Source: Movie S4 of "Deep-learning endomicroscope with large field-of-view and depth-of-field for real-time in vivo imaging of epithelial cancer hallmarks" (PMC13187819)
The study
The authors build PrecisionView, a pen-sized handheld contact microscope with a phase mask and a neural network that reconstructs each image, and test it on targets, excised tissue and the mouths of healthy volunteers.

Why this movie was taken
It is part of the in vivo oral imaging. The ventral tongue of a healthy adult was stained topically with 0.01% proflavine, and the probe was held against it and moved by hand, pausing about 2 s per site and then shifting about 2 mm. In the study, blue light gives proflavine fluorescence (cell nuclei) and green light gives label-free reflectance (blood vessels, dark through haemoglobin absorption), normally alternated at 1 Hz. It is not stated whether this movie contains both modes; the first and last frames look like fluorescence. Single greyscale panel of reconstructed frames, field about 5.2 × 3.9 mm, scale bar 500 µm. Acquisition was typically about 15 frames per second; no clock is printed and playback speed is not stated.

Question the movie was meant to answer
What tissue features can be seen on the ventral tongue during handheld scanning, and how clearly?

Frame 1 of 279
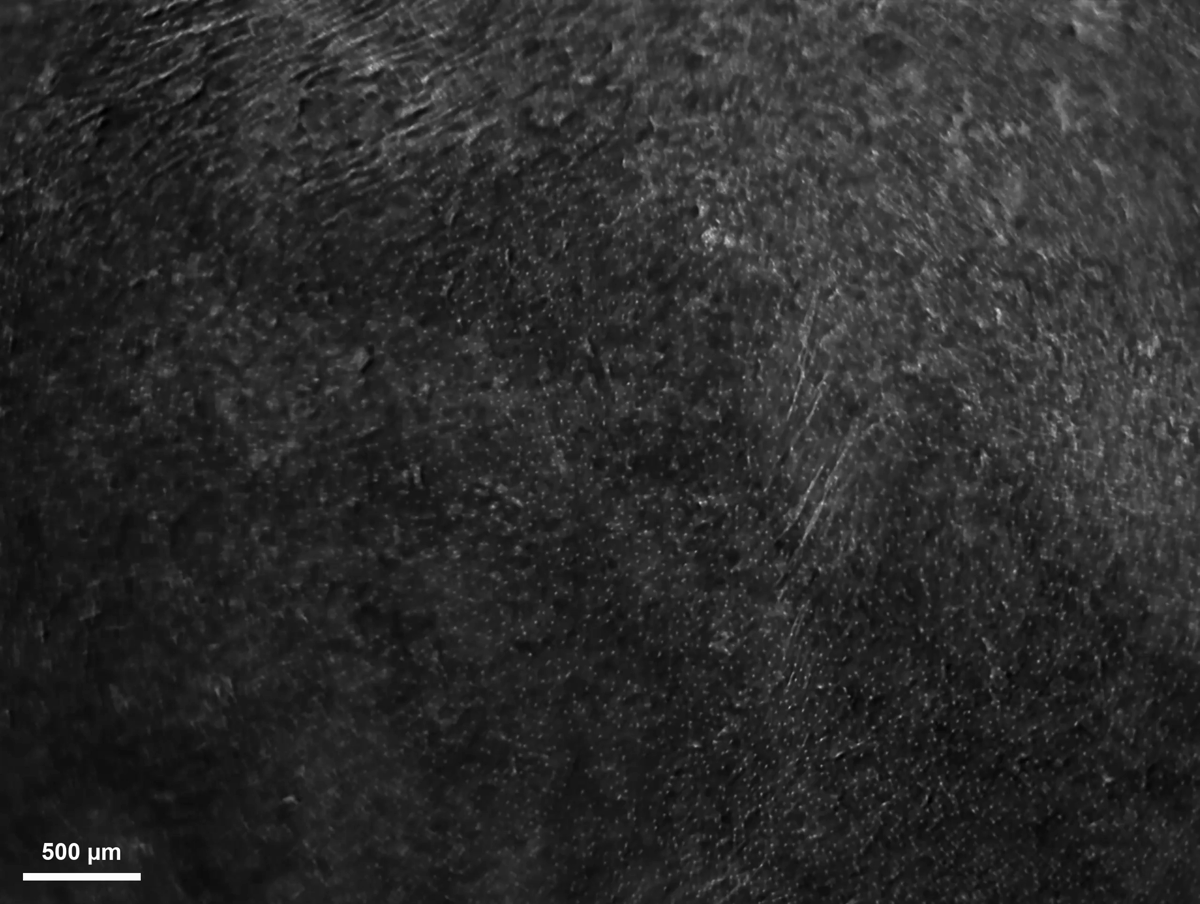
The ventral tongue is covered by a thin, normally non-keratinized stratified squamous epithelium over a vascular lamina propria. Basal cells divide, and their daughters move upward, flatten and widen until they are shed into saliva, so a healthy surface is paved with broad cells carrying small, widely separated nuclei. Proflavine enters from the surface and binds DNA, marking mainly the upper nuclei; it also sticks to shed cells and debris. Dysplasia typically crowds and enlarges nuclei, so the scan asks whether their size and spacing can be read across millimetres of living, moving mucosa.

At this site the superficial epithelium looks orderly: discrete nuclei dot the central and lower mucosa, each mostly 35–45 µm from its nearest neighbour and roughly 350 per mm² where they are sharpest. That gives each nucleus a territory some 50–60 µm wide, which fits large, flattened squamous cells, with no obvious crowded cluster. Toward the margin of the field the nuclei give way to patchy, hazy signal, probably dye held by loosened cells or mucus, although uneven contact could also hide them. Bundles of parallel streaks may be fine creases where the pliable mucosa is folded or stretched under the probe. No branching vessels stand out, as expected if this is the proflavine fluorescence view, which carries no haemoglobin contrast by design.

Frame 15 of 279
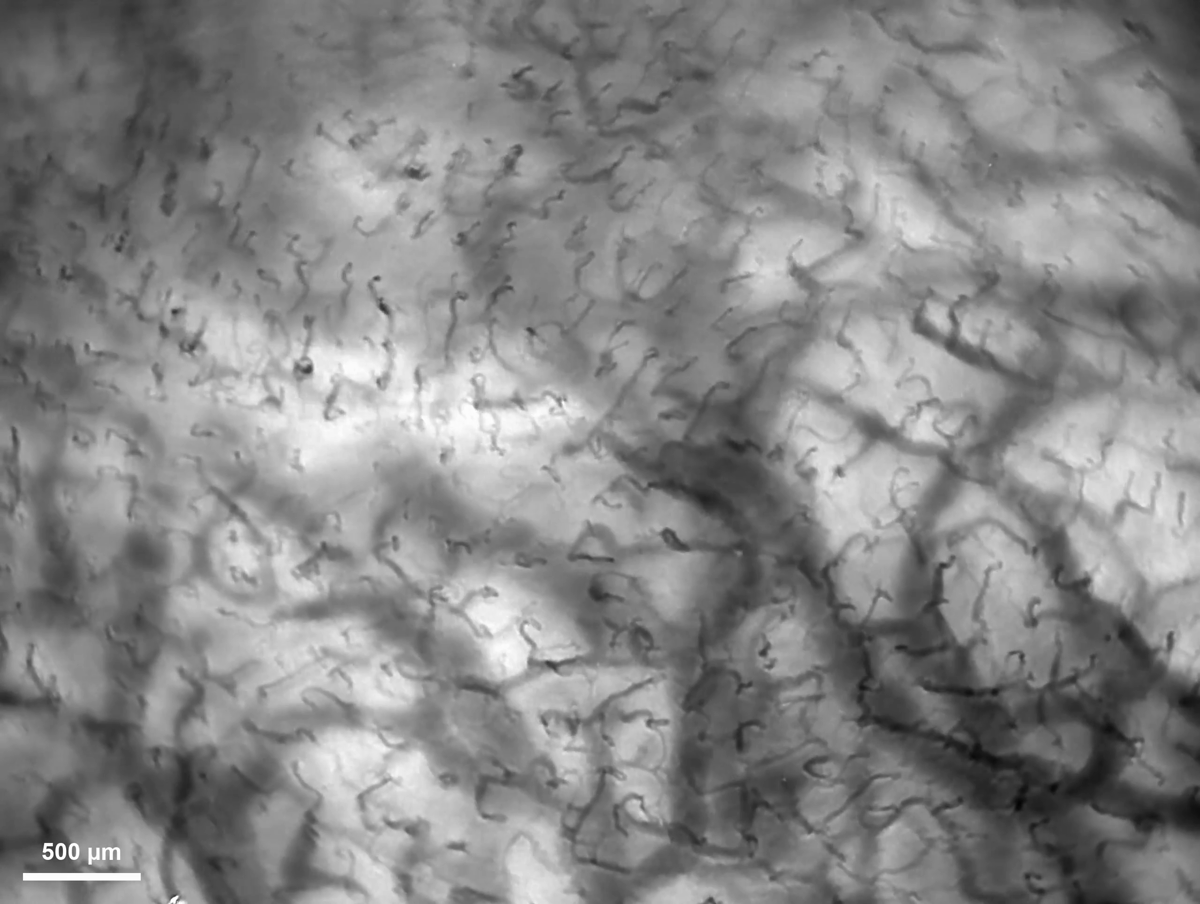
The blood supply beneath the epithelium is now visible because the view has switched to green reflectance, where haemoglobin absorbs the light. The switch shows that this movie contains both modes and that vessels were missing earlier for lack of contrast; the tissue itself did not change.

The epithelium has no vessels of its own, so its dividing basal cells depend on diffusion from capillaries in the connective-tissue papillae. Those capillaries are probably the many short, hooked or hairpin profiles, roughly 100–200 µm long. Beneath them, broader, blurred trunks branch and join, probably venules and small veins of the lamina propria or deeper, softened by scattering.

The loops are fairly evenly scattered, with no obvious dense cluster of dilated, coiled vessels of the kind associated with neoplasia. After the switch, the network keeps its pattern apart from slight displacement, and vessels remain dark, so probe contact has not emptied them. Blood flow itself cannot be judged here.

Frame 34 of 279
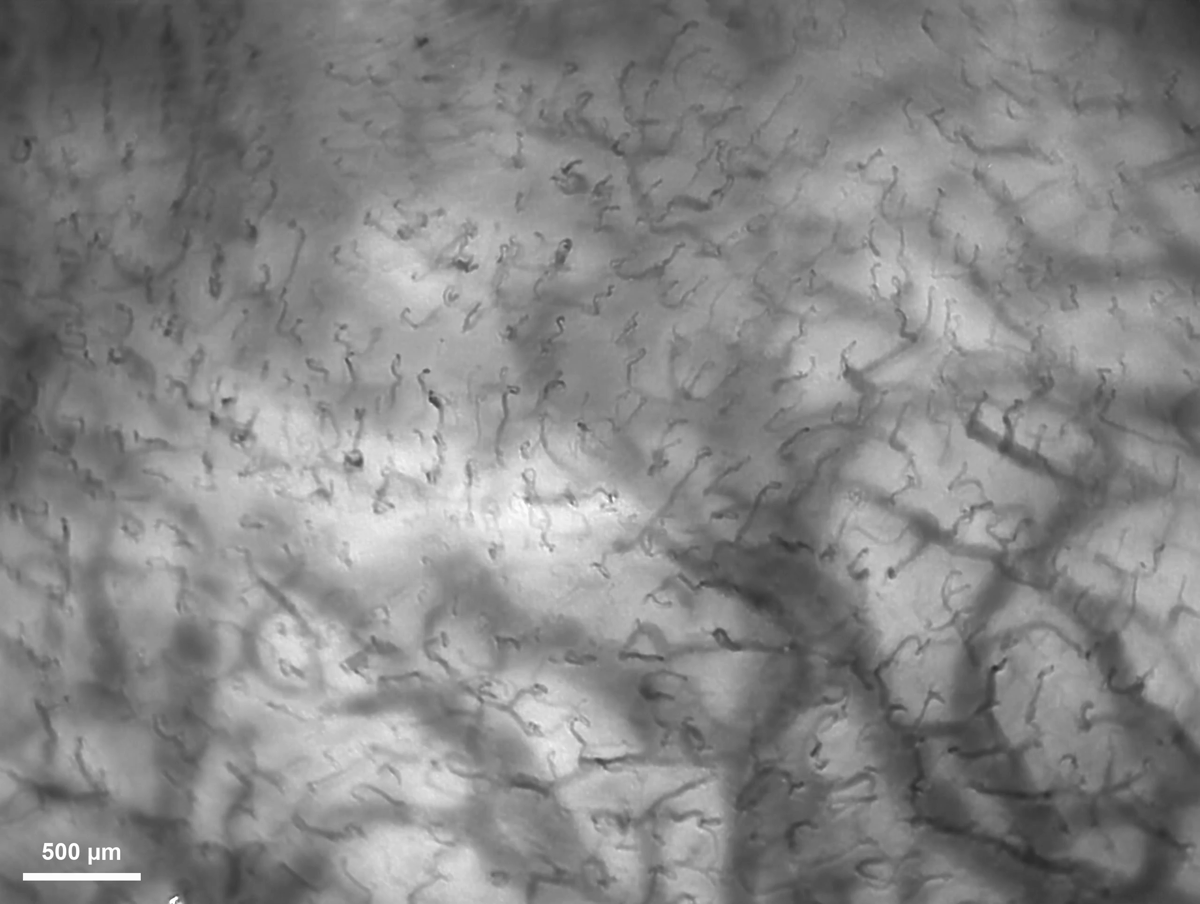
The mucosa slid past the probe as a nearly rigid sheet, carrying epithelium and blood supply together. The same hooked capillary loops return with their shapes and spacing kept, displaced roughly 0.4 mm. The blurred deeper trunks moved by about the same amount, so there is no obvious shear between papillae and deeper lamina propria, as expected where connective tissue ties the layers together.

Between the two vascular views, proflavine again marked small, separate nuclei over this region, so orderly surface cells lie above evenly scattered loops. The loops are typically spaced several surface cells apart, so each probably supplies a patch of epithelium. Nuclei smeared into short streaks during most of the fluorescence view reflect motion, not elongated nuclei. The parallel streaks travelled with the tissue, which supports surface creases over marks on the probe.

The loops and trunks are all still filled, so the drag has not blanched the tissue. The trunks look paler, but every image is scaled to the same overall brightness, so that cannot be read as veins emptying under pressure.

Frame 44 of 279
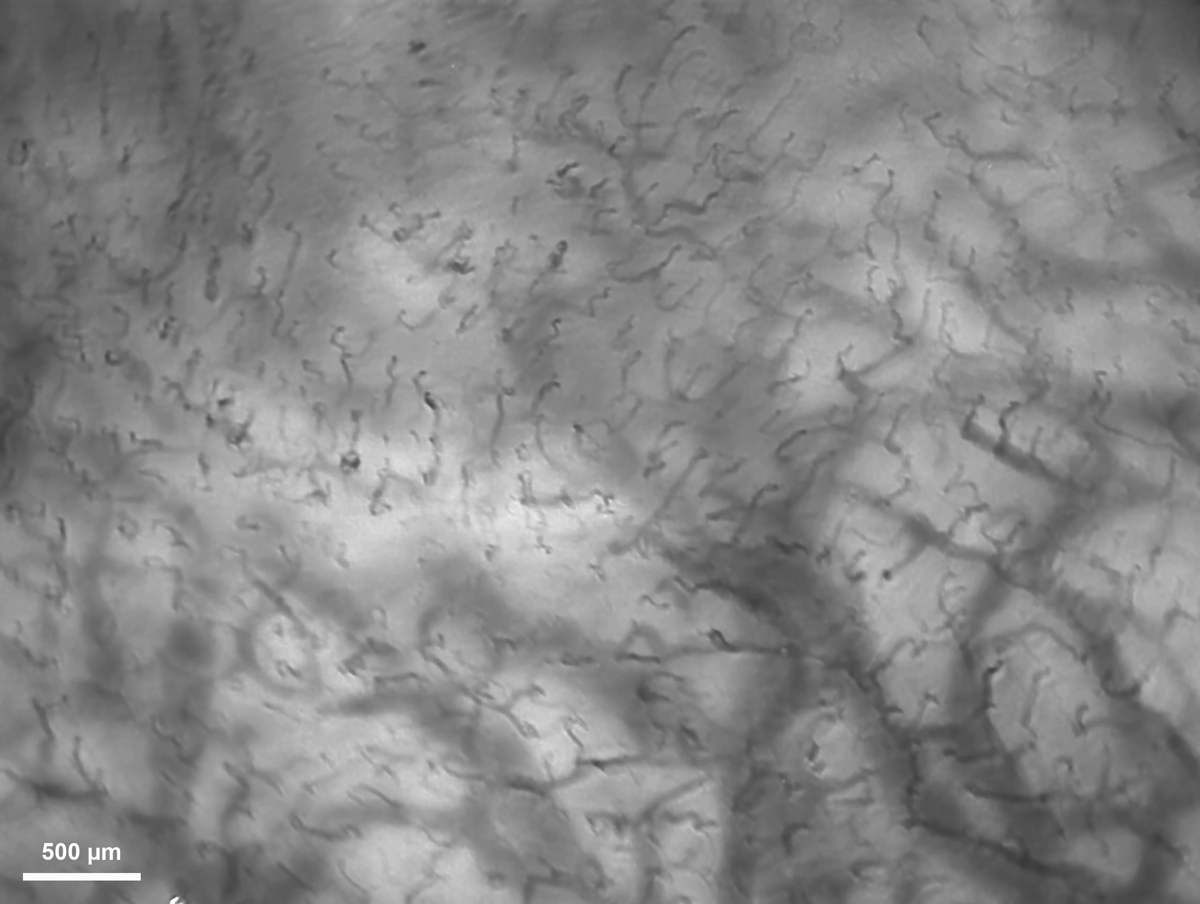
The mucosa has settled against the probe, and its blood supply keeps the same form. Capillary loops hold their shape and spacing, with shifts of only tens of micrometres at most, and no loop visibly fills, empties or widens. The deep trunks keep their width and course, so continuing compression of the veins gains no support. By the end, loops and trunks soften together, which points to slight motion or a change in imaging rather than blood loss.

The pause makes the vascular hierarchy easier to follow. In the upper central mucosa, several fine vessels converge on a sharper branching stem, probably a superficial collecting venule, although flow direction is not visible and an arteriole is possible. Elsewhere, broad blurred trunks enclose paler islands that still carry crisp loops. This fits a connected deeper plexus, in which alternative routes could help maintain perfusion when the soft tongue is pressed or bent.

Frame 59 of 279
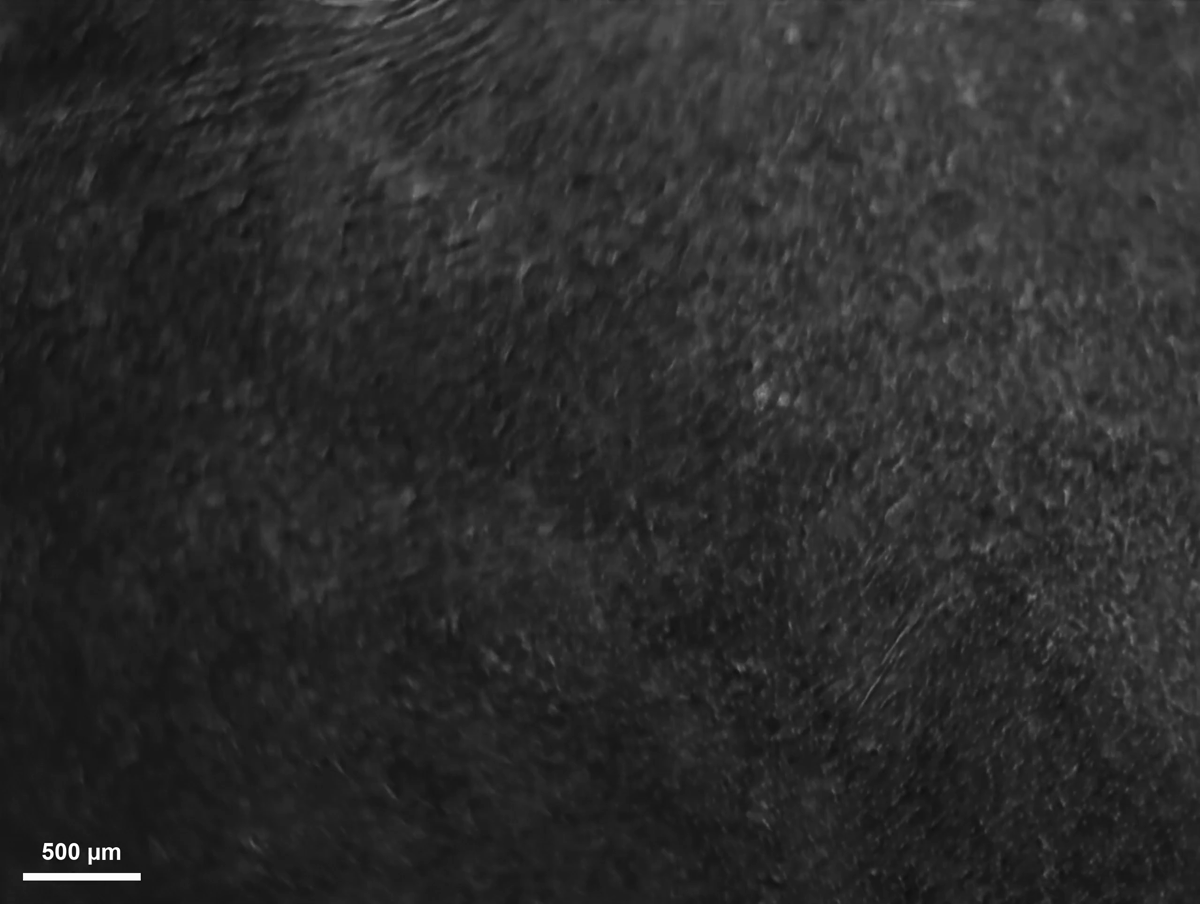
The surface epithelium keeps its even mosaic above the vessels just mapped. Proflavine again marks small, discrete nuclei with the same close, regular spacing where they are sharpest, and they dot the sheet over both vein trunks and the paler islands between them. Cell spacing therefore does not visibly follow the venous plexus, as expected if the layer is fed by diffusion from many scattered papillary loops.

Nuclei remain faint toward the lower left, although capillary loops were clear there moments earlier. Weak dye uptake, trapped mucus or surface cells out of focus is more likely than missing epithelium. A small bright cluster near the centre stays with the mosaic, perhaps loosened cells holding extra dye.

The sheet then starts to slide, and nuclei smear into streaks. It moves unevenly: tissue on the right first advances about 0.1 mm while the upper left moves only a few tens of micrometres, so the soft surface is briefly stretched or pivoted between them. The final loss of contrast affects nuclei and creases together during the fastest motion, too abruptly for dye washout, so it is mostly motion blur.

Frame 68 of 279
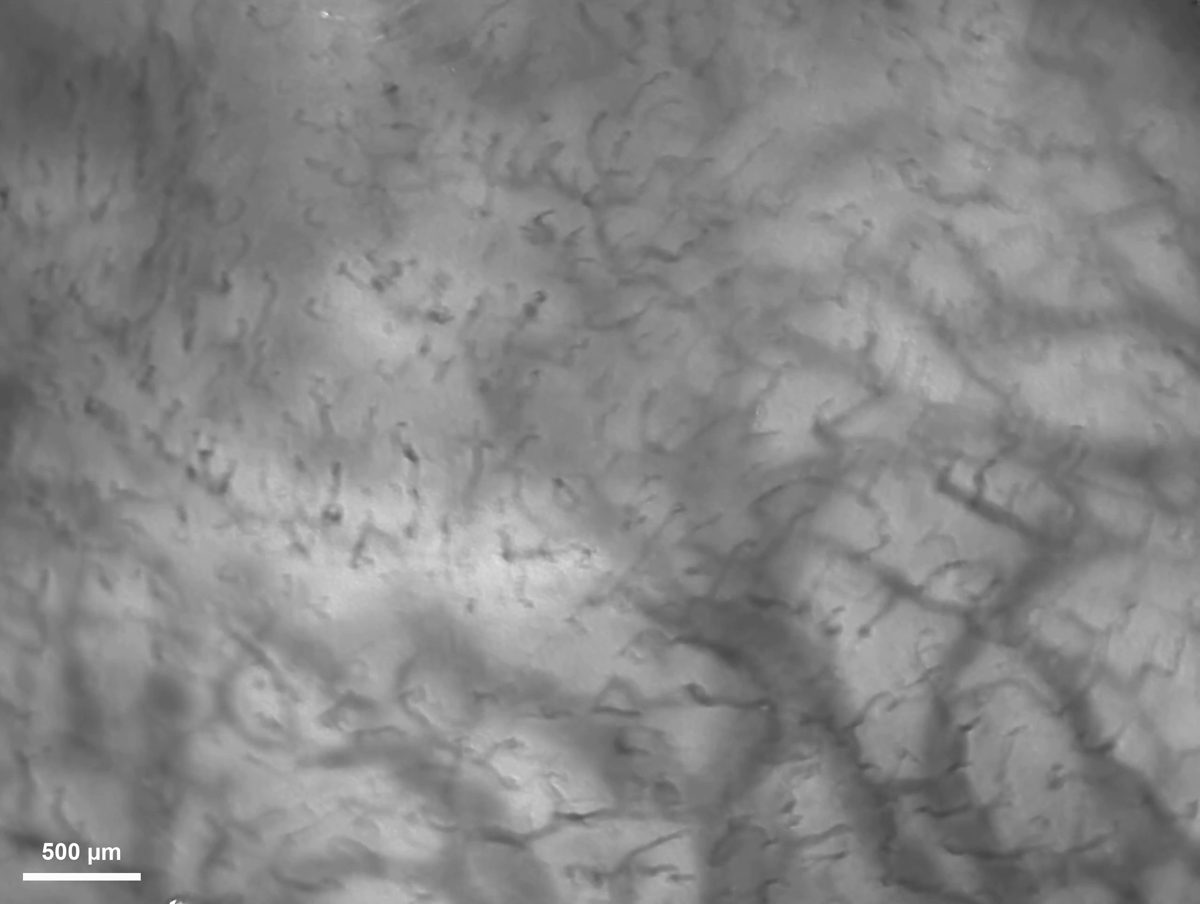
The mucosa finishes its slide and settles with the vessels beneath the epithelium still filled. In the last proflavine frames the left surface catches up, moving somewhat farther than the right, so part of the earlier stretch is released. As the tissue advances, a bright, curved dyed rim enters at the upper edge with creases running beneath it, probably the margin of a fold or raised structure.

In reflectance, loops and trunks drift by less than 0.1 mm and then hold their spacing, angles and calibre. The softening at the end affects all vessels together, so it is probably slight motion or defocus.

Papillary loops differ by region. Those on the left run largely parallel, several ending in dark tips, while those over the venous mesh on the right point in more varied directions. Probably each shows how its papilla leans: a steep loop projects as a dot, a tilted one as a hairpin. Probe pressure may tilt papillae, but natural variation is equally possible.

Well-defined loops persist at lower left, where nuclei were faint, so that area is perfused. At the mode switch, creases and vessels briefly appear together, then the creases vanish while vessels stay put; creases therefore probably belong to the dyed surface.

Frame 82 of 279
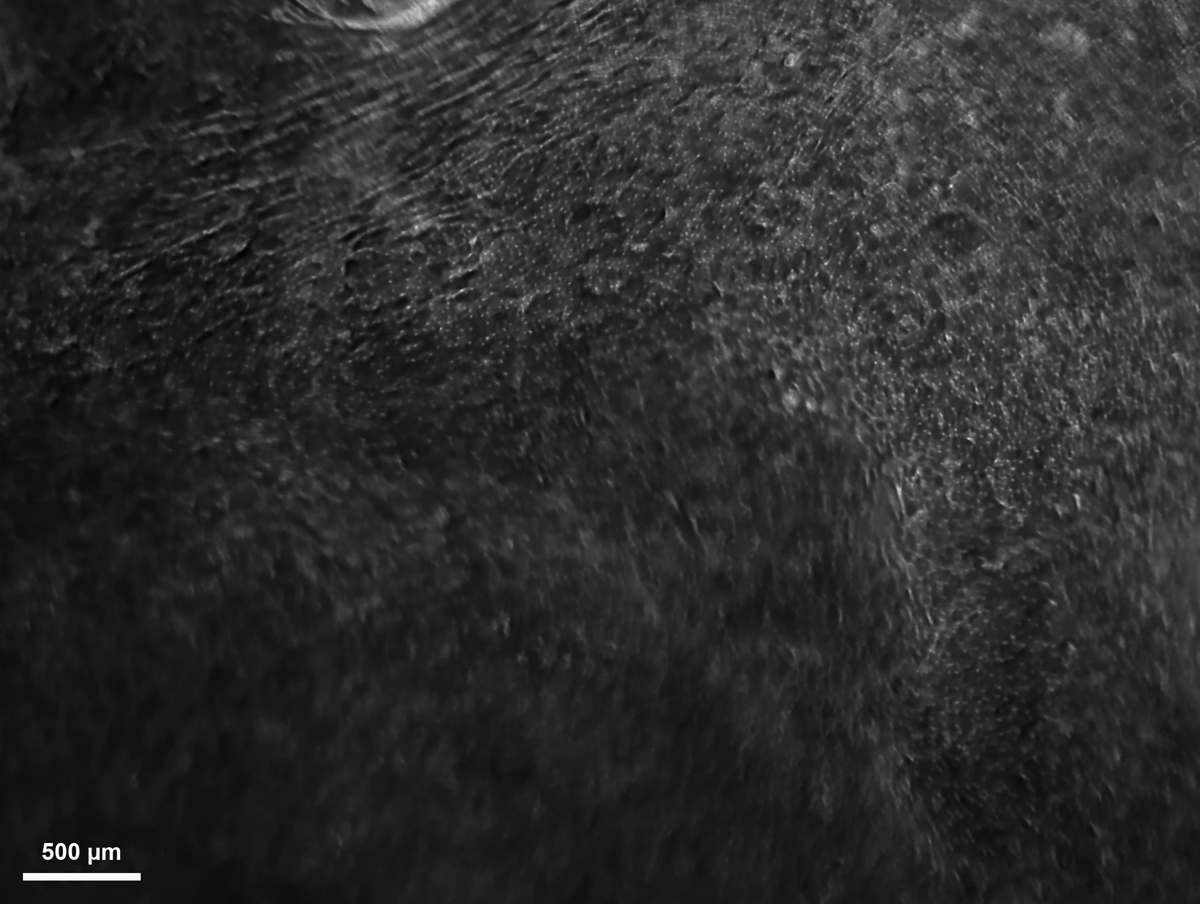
The pliable surface is now moving unevenly: one patch slides while its neighbour stays put. Just beforehand the vascular bed was jerked as a whole. Loops and trunks jumped about 0.12 mm sideways, recoiled over the next few frames, and came to lie about 0.1 mm farther along on the left but only about 0.05 mm on the right. They smeared in transit and came back crisp with the same shapes, so the vessels stayed filled and the tissue behaved elastically.

When proflavine fluorescence returns, separate nuclei at first extend over part of the left region where they had been faint, above clear capillary loops. This supports continuous epithelium there, although nuclei farther down remain unresolved. Those nuclei then smear, first sideways and then obliquely, as the lower central patch slides up to 0.2 mm. Nuclei in the upper central and upper right mucosa do not move at all, and a darker strip beside the patch stays point-like. The strip's near edge becomes streaked, and the dyed rim at the upper edge shifts slightly.

The mucosa is probably held by the probe in some places and dragged in others, buckling or stretching along the edge between them, so my earlier "nearly rigid sheet" holds only for that shift. Local loss of contact could add blur, but hardly directional streaks. Whether the deeper vessels follow cannot be seen in this mode.

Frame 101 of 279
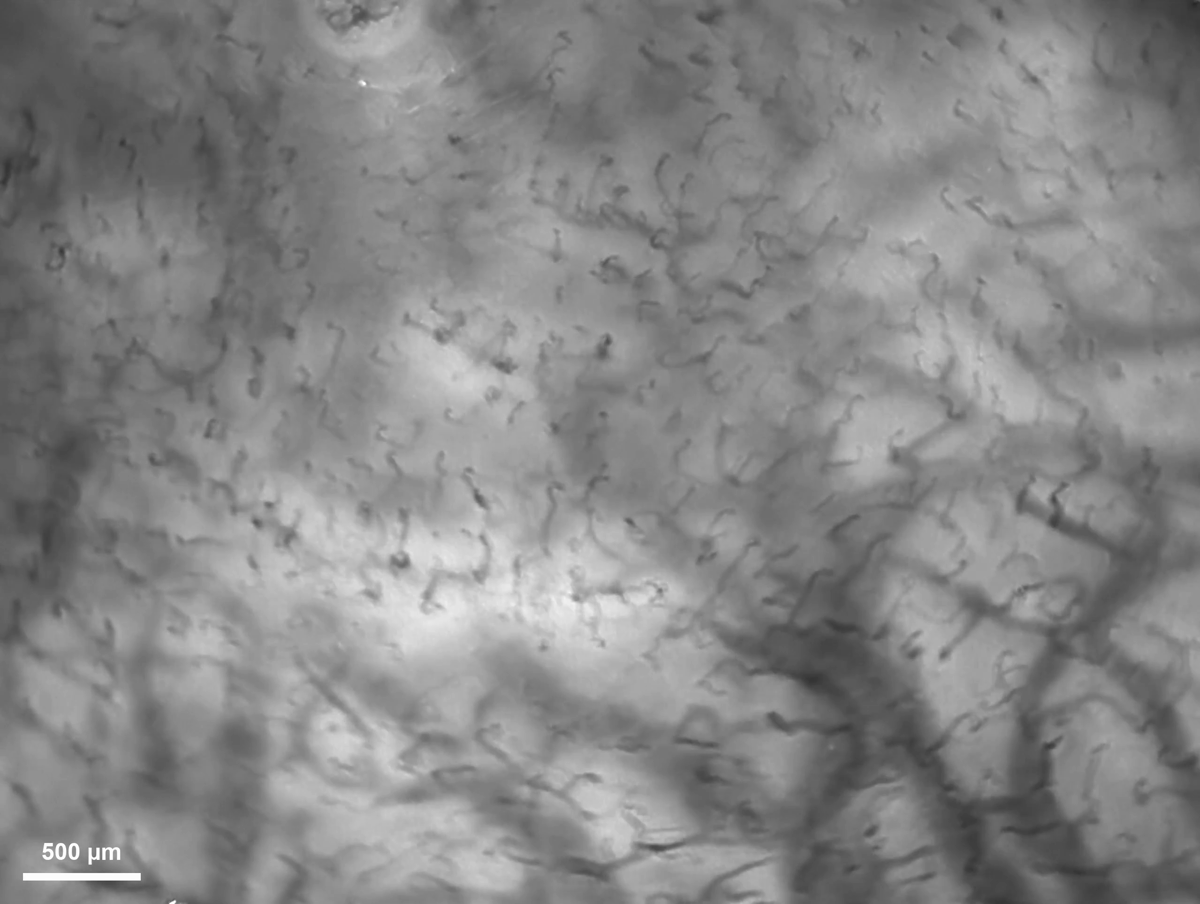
The mucosa slides a little farther and then settles, with its blood supply intact. While still in proflavine view, the central bright cluster and the rounded structure at the upper edge both shift about 0.25–0.3 mm in the same direction, so this stretch of surface travels together rather than continuing to part. The patch that had slipped ahead now moves along with it. As motion slows, separate nuclei emerge across much of the lower central area where they had been smeared or unresolved, which strengthens the case for continuous epithelium there; the far lower-left corner stays uncertain.

In reflectance, loops and deeper trunks remain filled and drift back by up to 0.1 mm against the direction of the slide, probably elastic recoil once the drag stops. Their sharpness comes and goes without a matching change in calibre, so it reflects imaging rather than perfusion.

The rounded structure, roughly 0.4–0.5 mm across, has a bright rim and dark, tangled contents, and creases bend around it. It may be a small raised papilla or fold with its own capillary tuft and dye held at its margin, although a trapped bubble or debris is possible.

